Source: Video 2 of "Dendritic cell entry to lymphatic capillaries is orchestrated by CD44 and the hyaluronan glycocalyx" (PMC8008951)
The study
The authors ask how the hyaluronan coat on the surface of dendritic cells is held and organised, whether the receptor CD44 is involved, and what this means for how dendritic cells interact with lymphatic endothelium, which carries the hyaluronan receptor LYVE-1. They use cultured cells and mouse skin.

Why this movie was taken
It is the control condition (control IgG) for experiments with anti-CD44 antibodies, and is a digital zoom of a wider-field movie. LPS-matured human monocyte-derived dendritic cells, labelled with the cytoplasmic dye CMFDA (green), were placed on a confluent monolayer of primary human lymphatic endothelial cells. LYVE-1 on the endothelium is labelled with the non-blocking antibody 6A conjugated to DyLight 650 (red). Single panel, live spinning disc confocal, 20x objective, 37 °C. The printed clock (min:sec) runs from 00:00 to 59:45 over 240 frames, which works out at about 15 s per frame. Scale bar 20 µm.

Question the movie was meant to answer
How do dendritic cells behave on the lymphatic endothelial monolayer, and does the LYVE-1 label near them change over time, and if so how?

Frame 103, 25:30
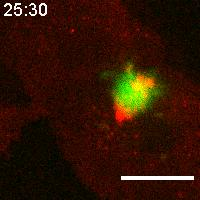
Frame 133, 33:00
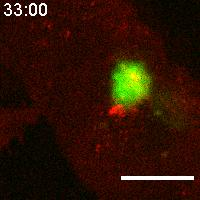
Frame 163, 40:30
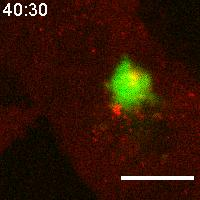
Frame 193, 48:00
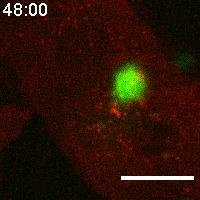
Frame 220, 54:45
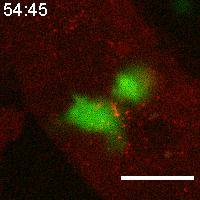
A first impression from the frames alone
A compact LYVE-1 patch outlasts close contact and stays on the endothelium as the dendritic cell body draws away. Seen: the rear LYVE-1 patch is dye-poor by 10:30 and sharply separate from the CMFDA-rich body by 20:15. It creeps after the cell until about 28:00, then stays within about 2 µm while the body draws back. It later narrows to a streak and breaks into puncta (54:45-59:45). Inference: receptor clustered by bound hyaluronan may persist as a footprint on the endothelial membrane after most of the contact has yielded. A dye-poor uropod tail, or shed dendritic membrane carrying label, would look the same. A post-contact receptor footprint would differ from a cluster that exists only under a bound cell.

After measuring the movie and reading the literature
Shrinking receptor patch lingers beside a dendritic cell
In one filmed dendritic cell, the endothelial receptor patch at its rear shrank to a few bright dots that stayed nearly in place when the cell body later swung aside, but whether the cell had let go of them was not tested.

What could not be tested comes first. There is no z-stack, dendritic membrane marker, hyaluronan probe or enzyme control, so whether the cell released the patch, and what holds it together, is unknown. In the parent movie, 0 of 3 other cells shows a patch after departure: one keeps it beside a cell still there, one loses most of it under the cell, one leaves nothing. The claim is therefore about one cell.

A dendritic cell docks on lymphatic endothelium by its rear, the uropod, whose hyaluronan coat binds the receptor LYVE-1. In this cell the LYVE-1 patch becomes dye-poor and separates from the dyed body: the gap grows from 0.6 um (frames 61-120) to 3.7 um (205-229). The patch creeps about 10 um with the cell, then holds within about 0.5 um rms. Drift, bleaching, bleed-through and repeated frames do not explain it. Late puncta exceed field texture (145 against a null maximum of 87).

Two parts need correcting. The compact patch does not simply outlast contact: it loses about 96% of its signal between frames 49 and 230, although red in the wider zone falls only to a third of its frame-97 value, so some is scattered as puncta. And the body hardly draws away: its centre stays about 6.6-8.5 um from the patch from frame 49 to 230. The first gap opens while the body is sharp and of steady size, by patch shrinkage, rounding and about 1 um of retreat. After about frame 169 the section shrinks and blurs, which fits the authors' statement that control cells transmigrate 'below the plane of view'; lifting would look the same.

In the last two minutes the body shifts about 6 um while the puncta group moves about 1 um, favouring endothelial puncta. Against release, the body swings round them and ends nearer, and dye-filled tips point at the patch at frame 144 and around 199-212.

Patches are rare with CD44 antibodies (1 of 33 and 0 of 13 observations, against 45 of 137). That concerns cluster formation, not persistence.

The source paper reports the cluster, uropod and exit from view; the figures opened (3, 5, S5) do not follow the cluster's fate. A group review says disengagement appears not to need LYVE-1 or glycocalyx shedding; a later model keeps the glycocalyx on the cell, which speaks against hyaluronan glue. A pre-bound bivalent antibody or local uptake could make the final puncta.

Verdict: a real, decaying docking cluster with a small residue in one cell; a footprint is possible, not shown.

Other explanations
Probabilities overlap where accounts can coexist.
1) Dye-poor uropod tail still attached, with LYVE-1 clustered beneath (about 50% for much of f103-229). For: fixed centre distance; a pointed dye-filled tip reaches toward the patch at f144 and again near f199-212, patch green rises to 60 at f145 and the gap narrows to 1.2 um; the body swings round the puncta and ends nearer (8.3 to 6.7 um); uropods are narrow in V6 and Fig 3B. Against: no dye bridge visible in the last frames; puncta barely move as the body does.
2) Post-contact receptor footprint held by bound hyaluronan (about 10%). For: puncta stay while the body shifts about 6 um. Against: 0 of 3 other cells shows it; compact patch mostly lost before any sideways departure; contact never shown to have ended; no hyaluronan imaged.
3) Local endocytic vesicles, or clusters held by the bivalent labelling antibody (about 20% for the late puncta). For: mAb 6A bound then washed before imaging; puncta behind the cell rise from about 2-4 to 7-11 per frame against 0-2 in two control boxes, partly because area is uncovered; bivalent antibody can cluster LYVE-1. Against: V1 field granularity flat.
4) Shed dendritic membrane carrying label (about 10%): no marker tests it.
5) Pure artefact (under 3%): bleed-through, drift, bleaching, duplicate frames tested.

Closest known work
Nearest: PMC8393520 (passages opened; group review): uropod attachment to LYVE-1 cups, and an unpublished statement that dendritic cell disengagement appears not to require shedding of LYVE-1 or of the CD44-bound glycocalyx. Same: LYVE-1 expected to stay on endothelium. Left as new: only a time course of one decaying patch and its near-stationary residue.
PMC8008951 (opened, source): same cluster at one pole and exit from view; fate of the cluster not followed.
PMC11926218 (passages opened): hypothetical rapid sliding release with the glycocalyx kept on the cell; argues against hyaluronan left behind as glue.
PMC13297582 (passages opened): same model with uropod retraction; no residual patch in passages read.
PMC7152780 (passages opened): actin corrals LYVE-1; bivalent antibody can force clustering; no dendritic cell imaging in passages read.
PMC10431918 (not opened, abstract): CD31 and uropod detachment of neutrophils.

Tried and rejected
Rejected by test: bleed-through, drift, bleaching, repeated frames. Field-wide antibody internalisation in V1: granularity flat, 30.4 to 30.9 spots per 10,000 px; V3 fell slightly, 45.5 to 42.0. Automatic search of V1/V3 for patches without a cell was swamped by naturally bright endothelium and its output was cut off; not used. Debris as a fiducial failed because the peak jumped; phase correlation used instead. A second dendritic cell crosses beside the patch at about f205-228 without carrying the puncta off, but may be in another plane. My first wording, that the gap opens mainly by shrinking of the green section, was too broad: it holds only after about f169.

